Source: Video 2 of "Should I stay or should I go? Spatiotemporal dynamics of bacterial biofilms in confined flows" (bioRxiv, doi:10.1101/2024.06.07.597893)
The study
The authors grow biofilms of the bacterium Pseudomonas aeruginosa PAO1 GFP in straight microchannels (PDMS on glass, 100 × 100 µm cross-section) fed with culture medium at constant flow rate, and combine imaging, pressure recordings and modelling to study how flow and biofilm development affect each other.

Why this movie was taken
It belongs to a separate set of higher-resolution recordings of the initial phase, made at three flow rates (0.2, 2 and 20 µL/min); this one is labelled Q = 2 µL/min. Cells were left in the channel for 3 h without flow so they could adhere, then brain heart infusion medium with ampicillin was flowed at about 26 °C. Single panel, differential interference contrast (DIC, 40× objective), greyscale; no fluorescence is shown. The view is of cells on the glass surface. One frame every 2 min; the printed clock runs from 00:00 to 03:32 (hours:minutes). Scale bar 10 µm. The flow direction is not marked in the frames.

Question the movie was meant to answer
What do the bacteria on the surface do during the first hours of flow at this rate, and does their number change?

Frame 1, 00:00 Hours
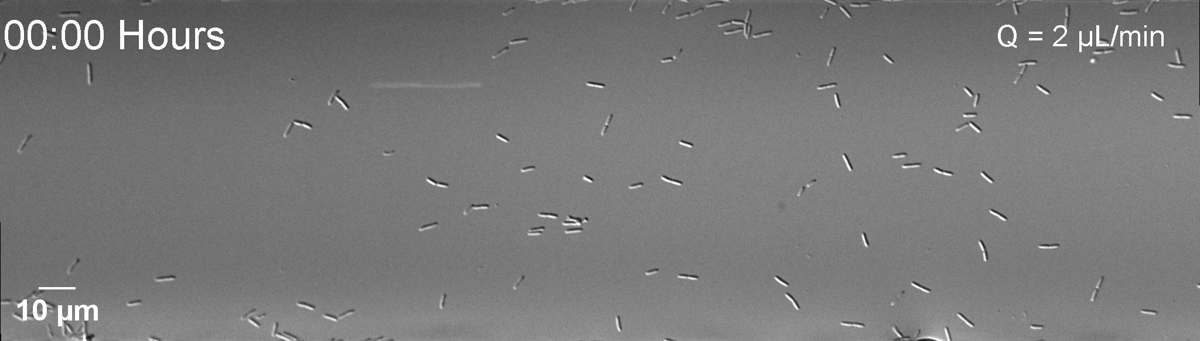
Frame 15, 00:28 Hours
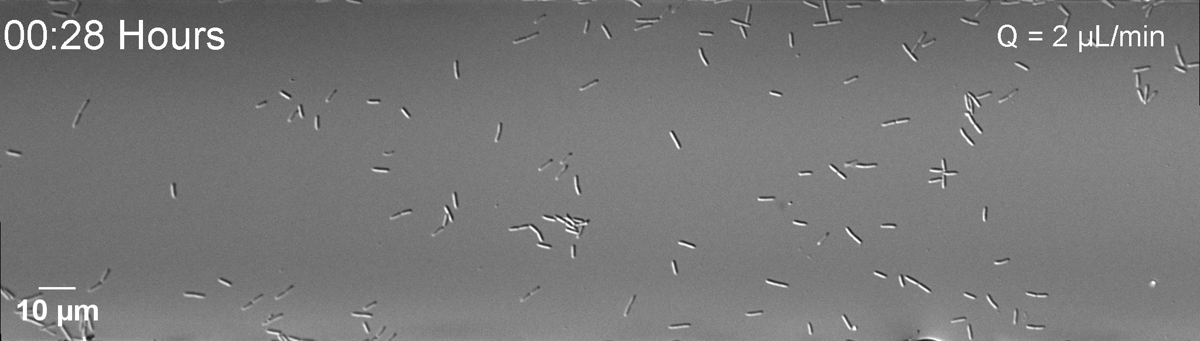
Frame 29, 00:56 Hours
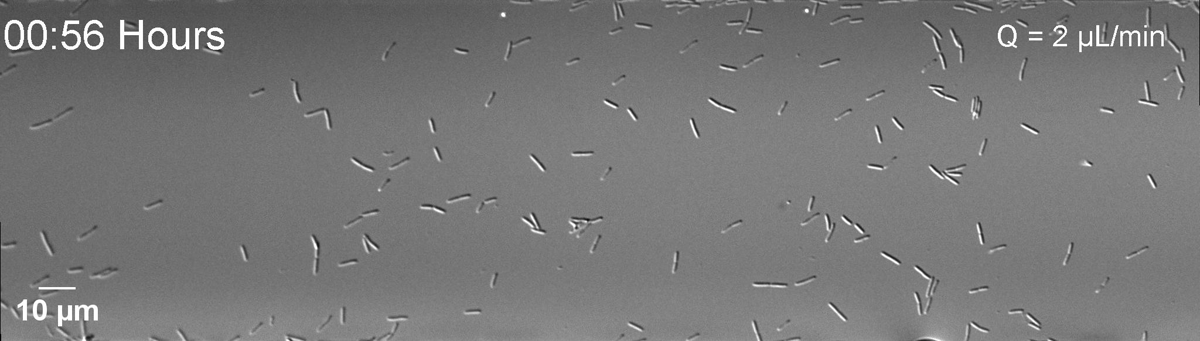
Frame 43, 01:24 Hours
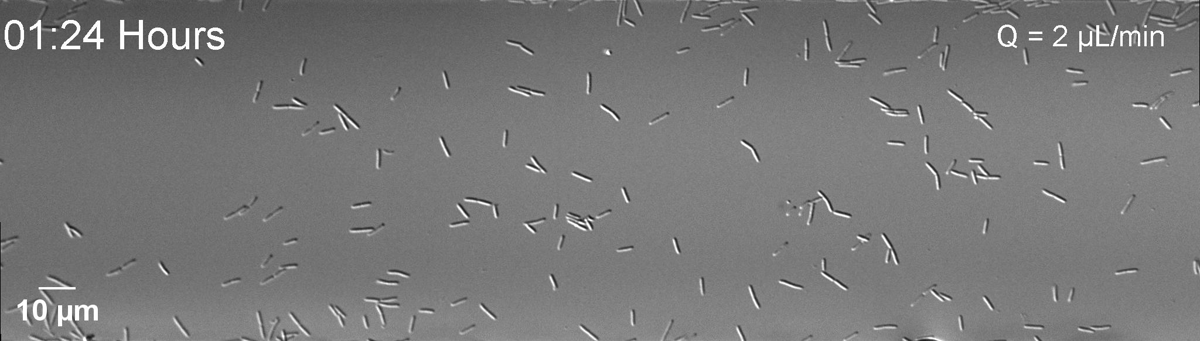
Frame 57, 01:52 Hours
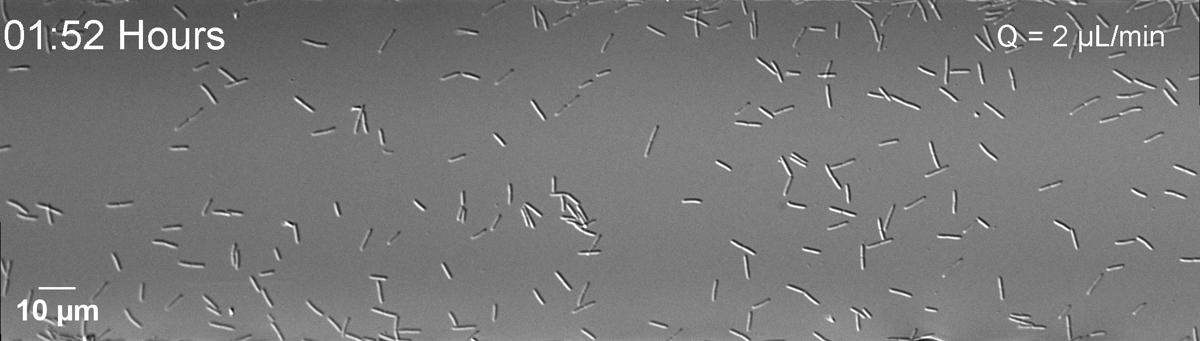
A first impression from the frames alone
Cells seem to get longer over the movie, so counts understate biomass growth and exaggerate losses. Seen: in the close-ups, typical rods at 00:06-00:12 are about 4 µm long by eye. Many at 03:32 are 5-7 µm and still undivided or joined. One apparent lineage starts about 3.3 µm long at 00:06, just after its parent pair splits. It is about 7.5-8 µm, kinked and still joined at 01:06, more than twice its birth length. Its length doubles in roughly 50 min, matching the notes. Inference: part of the gap between 50-minute elongation and 90-minute number doubling may come from larger cells and delayed separation, not detachment or emigration. Established: cells shifted into rich medium usually become larger; mild beta-lactam stress can also delay septation. The 'losses offset half of growth' conclusion in the notes assumes constant cell size.

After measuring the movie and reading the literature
Bacteria lengthen early; this explains few apparent losses
During the first one to two hours of flow the attached bacteria become about a quarter longer and then stay near that size, which accounts for only about 15% of the gap between how fast single cells grow and how fast their number rises on the surface.

Two things are untested: why the bacteria lengthen, since there is no ampicillin-free or pre-adapted movie, and where the missing cells go, since departures were not followed.

The lengthening itself is real. Isolated rods average 4.16 µm in the first 24 minutes and about 5.3 µm from roughly 1.5-2 hours on, with constant apparent width. Four selection rules agree and artificial crowding of early frames does not reproduce it. The named lineage is there: 3.24 µm at 00:12, 7.19 µm and still joined at 01:06. The step occurs in 3 of 3 movies, one per flow rate. It is an early step with a plateau rather than a rise over the whole movie.

The part about delayed separation is mixed. Joined or constricted rods do not become commoner (8% falling to 3%), but they do become longer, and long rods are less often constricted later. Length at clean separation shows no significant trend here (22 events), rises at 0.2 µL/min (17 events) and perhaps at 20 (20 events). So the size at which cells divide may also rise. That fits either normal enlargement of plate-grown cells put into fresh medium, well known in other bacteria, or a mild septation delay. The first is more likely, because the cells had already met ampicillin on plates and in suspension, but this is inference.

The consequence is small. Without any growth filter, 95 tracked rods elongate at a median of 1.00 per hour. Rod number rises at 0.459 per hour (91 min; the paper's average is 96 min) and total length at 0.541 per hour. Measuring length closes 15-17% of the gap. The first reader's refuting outcome did not occur, as total length rose about 6.5-7-fold; but about 45% of growth, rather than 54%, is still missing. Only 4 of 95 tracked rods barely elongate, so non-growers among isolated rods cannot fill it. Net departure is the likely remainder, inferred.

The paper plots number only and calls its doubling times apparent; I found no length or elongation in the parts read. Its stated 20 µm2 object limit would, if literal, bias counts the opposite way.

A by-product: elongation is similar at the three flows (0.85, 1.00, 0.93 per hour; 52, 95, 115 tracks), slightly lower at the slowest, while published number doubling spans 96-198 min. That points to retention, which the authors already list as possible.

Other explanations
Delayed septation (including mild ampicillin effect): for, constricted rods get longer, long rods are less often constricted, and separation length rises in 1 of 3 movies significantly. Against, joined fraction never rises, lengths plateau, and ampicillin at 300 µg/mL was already on the plates and in the suspension medium. Cannot be separated from normal larger size without an ampicillin-free control. About 18%.
Selective loss of short newborn cells: raises the mean without growth in size; departing cells were not measured. Against, similar at flows differing 100-fold. About 8%.
Age structure (many newborns at time zero): may add to the early step; hard to square with a sustained plateau and a 10th percentile up by a third. About 5%.
Segmentation, focus or crowding artefact: constant width, crowding control, four selection rules. About 4%.

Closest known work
Nearest, PMC4604555 (opened): E. coli left on PET enlarge strongly in the first hour of fresh medium, before dividing; detachment counted separately. Same size step on a surface. Differs: species, no flow, 2 h without division; there slow surface doubling was not due to detachment. What is left as new: a measured size for P. aeruginosa under flow at three rates and how little it corrects the count.
PMC8009875 (opened): length rises about 3-fold, peak 1.5 h after dilution from stationary phase; shape dynamics similar in several species. Same kind and timing; larger, not surface flow.
PMC13018629 (opened): E. coli and Salmonella enlarge about 2 h after resuspension in rich medium, sustained with fresh medium. Same; planktonic.
PMC7042694 (opened): P. aeruginosa PAO1/PA14 divide-detach lineage model; covers losses, no length correction in the passages read.
PMC11263347 (opened): E. coli under flow; detachment plus a non-dividing fraction lower number growth. Here only 4-6% of tracked rods were non-elongating.
PMC10163005 (abstract only): theory that single-cell and population growth rates decouple when nutrients change.

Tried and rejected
Counting connected objects: fails when crowded (90 to 153 objects while rods rise over four-fold). Mask area as biomass: halo dilates it, so centre lines were used. Scripts that returned nothing were rerun smaller. Automated rod count checked by eye in two tiles of frame 107 only: 26 and 37.5 against 29 and 39. An earlier elongation estimate used a one-sided growth filter (0.99/h); redone without it, 1.00/h. A first-half-hour weighted mean of 0.52/h disagreed with the median 0.94/h; probably long tracks of static debris, which a check removes. My first view that separation length is flat was narrowed: true only for this movie's 22 events, not for constricted rods or the 0.2 µL/min movie. My first view that the preculture excludes a medium shift was withdrawn after Fig 1 showed plate-grown inoculum.

